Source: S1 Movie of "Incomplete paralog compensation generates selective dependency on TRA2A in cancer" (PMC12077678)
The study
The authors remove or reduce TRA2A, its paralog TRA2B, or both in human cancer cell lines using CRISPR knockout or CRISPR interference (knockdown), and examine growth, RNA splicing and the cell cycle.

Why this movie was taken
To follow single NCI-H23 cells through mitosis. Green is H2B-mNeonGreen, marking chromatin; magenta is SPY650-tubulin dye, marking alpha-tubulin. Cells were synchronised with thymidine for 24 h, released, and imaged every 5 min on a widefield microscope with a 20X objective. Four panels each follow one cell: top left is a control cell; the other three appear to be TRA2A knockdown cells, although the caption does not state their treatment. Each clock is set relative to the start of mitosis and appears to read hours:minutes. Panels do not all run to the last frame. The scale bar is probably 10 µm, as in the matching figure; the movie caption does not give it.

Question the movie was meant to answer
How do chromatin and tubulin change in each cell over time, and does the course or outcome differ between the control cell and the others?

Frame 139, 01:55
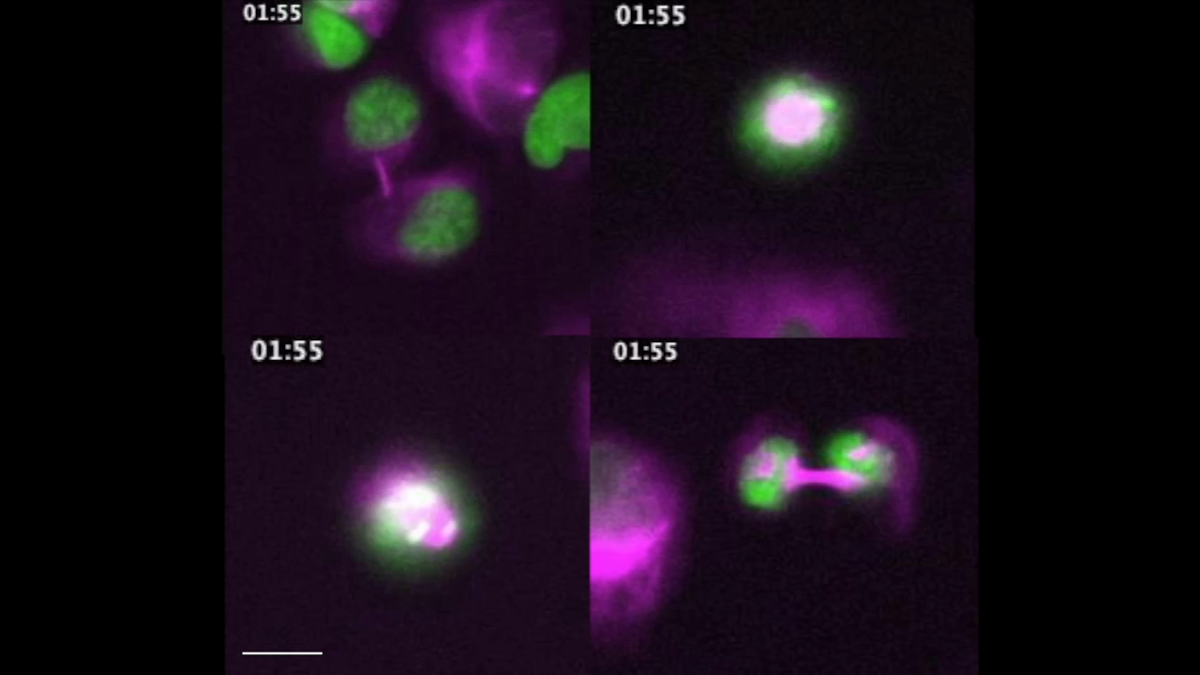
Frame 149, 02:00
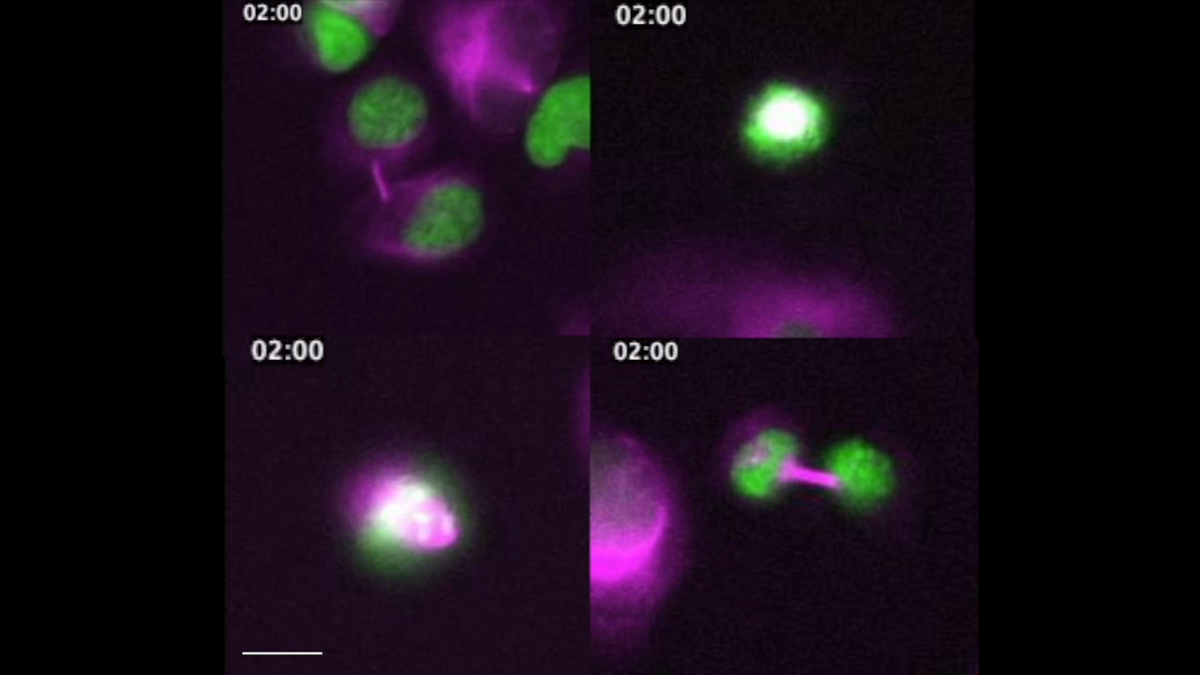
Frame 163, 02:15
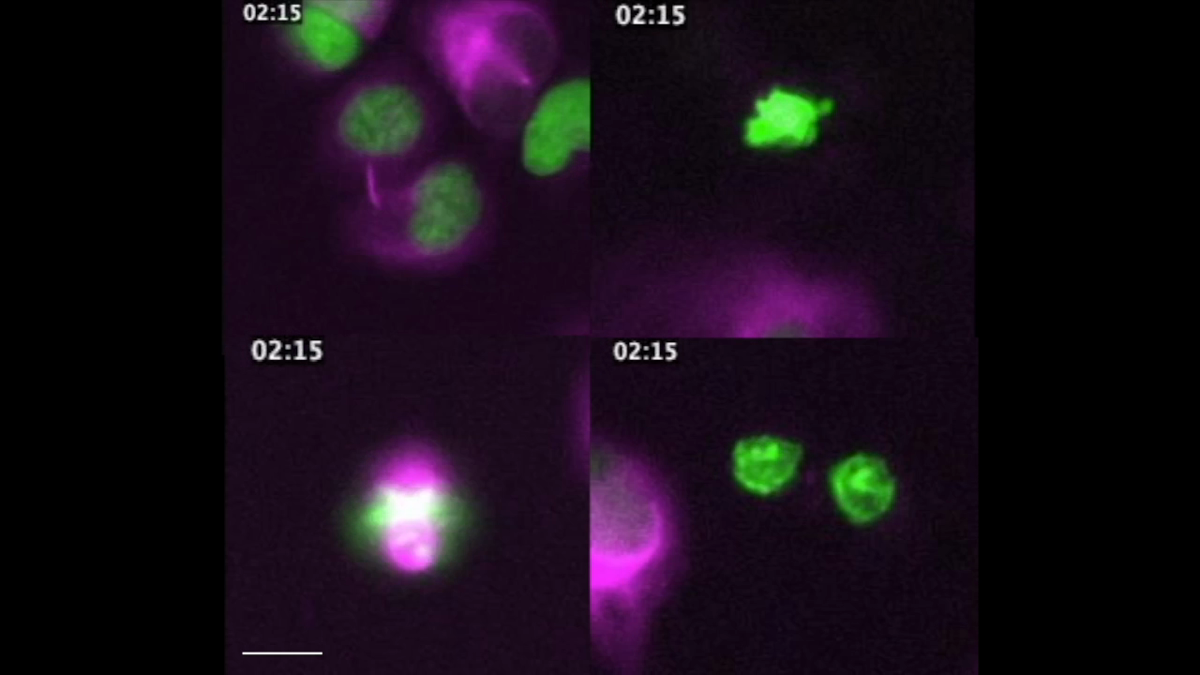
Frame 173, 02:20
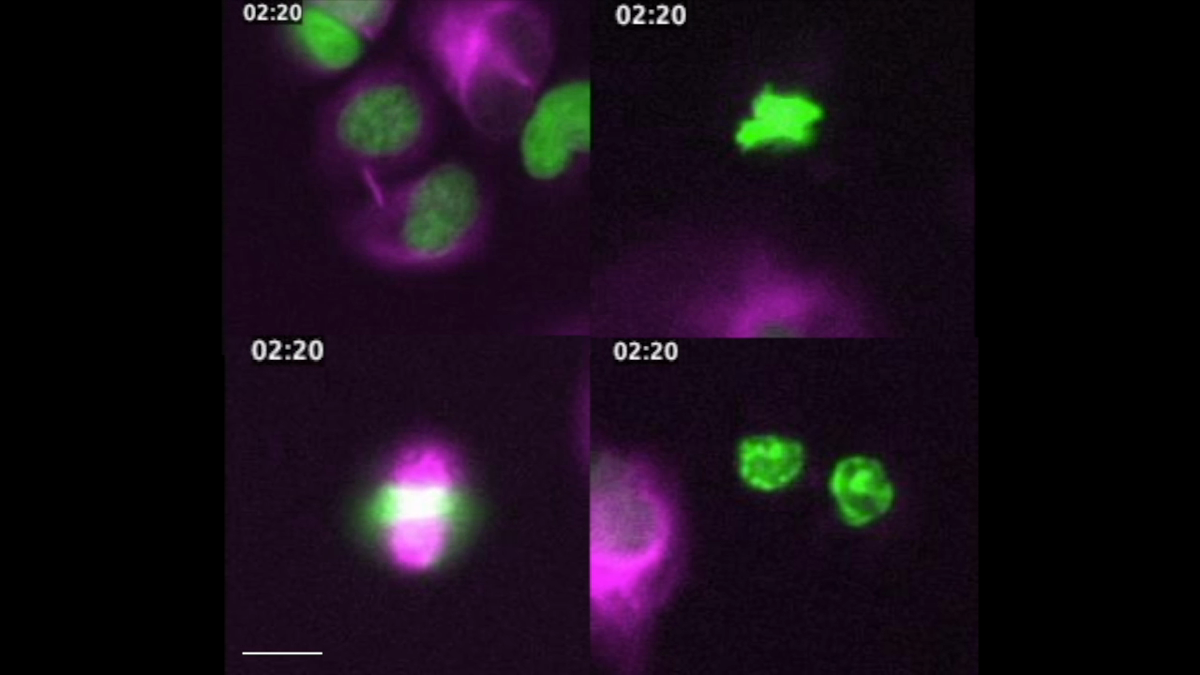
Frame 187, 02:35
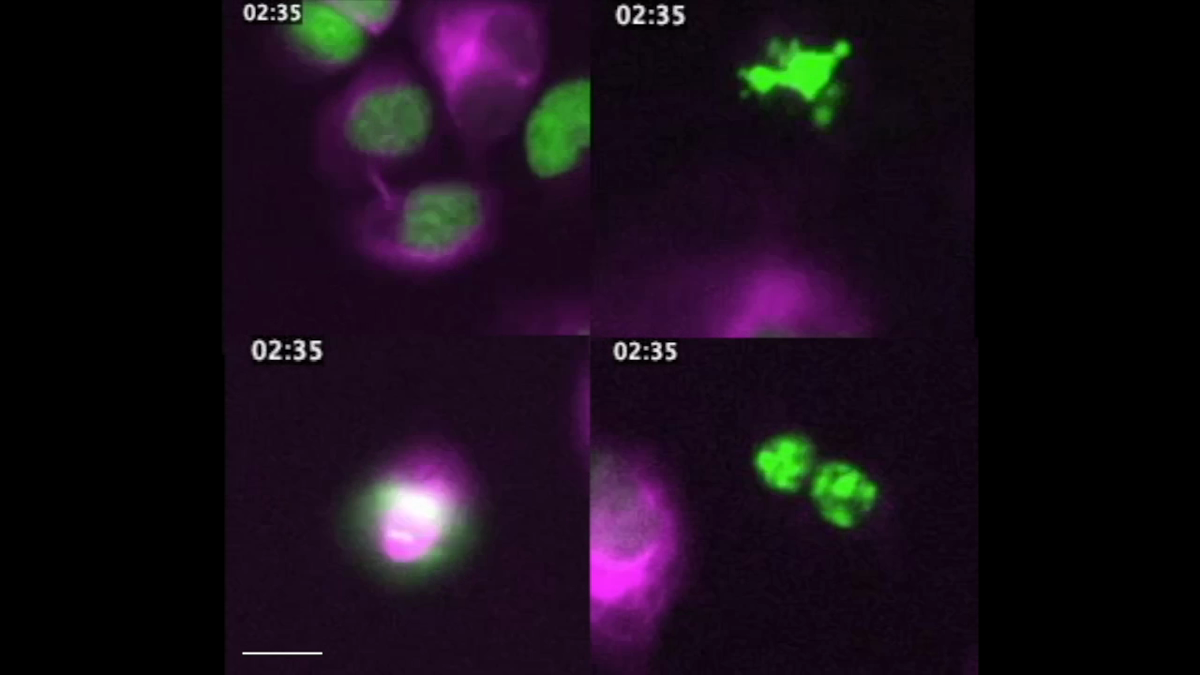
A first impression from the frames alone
Daughters of a clean-looking anaphase lose microtubules first, then recondense their nuclei. Seen: tubulin leaves one daughter at 02:00 and the other at 02:05, while the nuclei are still rounded and expanded. Only afterwards, from 02:10 to 02:35, does H2B become rimmed, ribbed and clumped. Established: apoptotic chromatin can pass through rim, beaded and collapsed stages, and mitotic entry also clears interphase microtubules before visible chromosomes form. Inference: this is either death in early G1 or a failed mitotic exit with return of mitotic kinase activity. Absence of a new spindle and the final smooth clumps favour death. Scoring only anaphase success would count this cell as a normal division.

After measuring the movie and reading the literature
Both daughter cells die minutes after dividing
In one TRA2A-depleted cancer cell, both newborn daughters lost their microtubule signal about 20 to 25 minutes after the chromosomes separated, and over the next half hour or more their nuclei shrank into bright clumps, which looks like ordinary cell death and is how the authors labelled it.

What is missing comes first: this cell carried no caspase, membrane, kinase or nuclear-envelope reporter, and there is no second movie. The mode and cause of its death are therefore untested, and everything below is one dividing cell with two daughters.

A cell that has just separated its chromosomes should flatten, rebuild microtubules and let its nuclei swell. Both control daughters do: nuclei grow from about 3000 to 5000 pixels, H2B dilutes, and surrounding tubulin dips then rises. The lower-right cell starts normally, with a bipolar anaphase at about 01:35-01:40, a bridge and expanding nuclei. Then it turns back. Tubulin signal disappears around the right daughter at 02:00 and the left at 02:05; the bridge shrinks to a rod, a dot, and nothing by 02:15. H2B texture jumps at 02:10 in both nuclei, which develop rims and ribs, then clumps, then smooth lumps, with 34-41% less area. A neighbour in the same panel keeps its tubulin and sharpness, and subtracting possible tubulin bleed-through from the green channel leaves the jump at 02:10 in six of six settings. Total H2B is flat for about 25 minutes after tubulin loss; whether it was flat across the loss depends on that correction. The first reader's observation stands, with a lag of one or two images.

Death is much the better reading. No spindle, aster or plate appears in the next hour, and the end state is smooth lumps. Anaphase reversal is known when the proteasome is blocked, but those cells regain mitotic organisation. Early microtubule loss is described for a fast form of apoptosis in G2/M cells, although the same review says G1 cells keep theirs early, and one of the other two dying cells here keeps tubulin signal to the end. Loss of dye could also reflect membrane failure; the longer-lived bridge argues against simple leakage but does not exclude it.

The warning that this cell would be counted as a normal division does not apply to this study. Figure 5E shows this same cell as 'Death in anaphase-telophase', including round nuclei with a tubulin dot and later clumped nuclei without tubulin. S5C counts that class at about 17% of dying mitotic cells, plus about 14% in interphase, and the text says cells died throughout and subsequent to mitosis.

Verdict: a real event, already pictured and categorised by the authors. What is left, tubulin loss 5-10 minutes before visible condensation, fits known biology and is of low interest unless repeated with kinase, caspase and membrane reporters.

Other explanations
1. Necrosis-like death or primary membrane rupture, including light damage (about 15%). For: sudden near-complete signal loss; the dye reports retained labelled tubulin, not microtubules directly; control cells also show about 14% mitotic death. Against: bridge signal lasts 5-10 min longer, H2B is retained, clumping is staged over 30+ min, the neighbour under the same light stays healthy. Untested: needs a membrane dye.
2. Failed mitotic exit or return of Cdk1 activity (about 4%). For: microtubule loss then condensation, in both sisters together; metaphase-like reversal of anaphase is published under proteasome inhibition. Against: no spindle or asters for over an hour, no resolved chromosomes or plate, smooth-clump end. Untested: needs a Cdk1 or cyclin B1 reporter.
3. Focus, display or crosstalk artefact (about 1%). Against: stable neighbour, sharper nuclei, order unchanged in 6 of 6 crosstalk/threshold settings.
4. Normal early G1. Against: 2 of 2 control daughters expand and regain tubulin.

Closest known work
Nearest: PMC12077678 (source, opened): same cell, same outcome, pictured and categorised. Left over: only the 5-10 min order and the sister timing, in one event.
PMC5713361 (opened): review; microtubules depolymerise early in the fast apoptosis of G2/M cells. Same early loss; differs in genotoxic drugs, a later apoptotic network, no telophase sisters, and G1 cells described as keeping microtubules early.
PMC4506520 (opened): p53-dependent post-mitotic apoptosis after CENP-E loss with an impaired checkpoint; passages read gave no minute-scale death in telophase.
PMC6706241 (opened): MG132 lets anaphase cells revert to a metaphase-like state; the rival's precedent, but mitotic organisation is retained.
PMC544570 (opened): daughters severed from the midzone in early anaphase delay interphase, not death.
PMC2713420 (opened): nuclear apoptotic events depend on caspase-3; no stage sequence in passages read.

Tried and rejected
Focus, bleaching and display change, tested on the neighbour: rejected for the field; a cell-specific z shift remains untested. Tubulin bleed-through masking earlier texture: rejected, 6 of 6 settings keep the jump at 02:10. Firm H2B constancy across the tubulin loss: withdrawn, as it depends on crosstalk. Chromatin bridge: not demonstrated, crosstalk suffices. A first segmentation drifted or failed and was replaced by fixed-threshold tracking. A tubulin-first order in all dying cells: not testable in 2 of 3, and 1 of 3 retains tubulin. Ten searches found no paper on exactly this order in telophase sisters; limited search, not evidence of novelty.

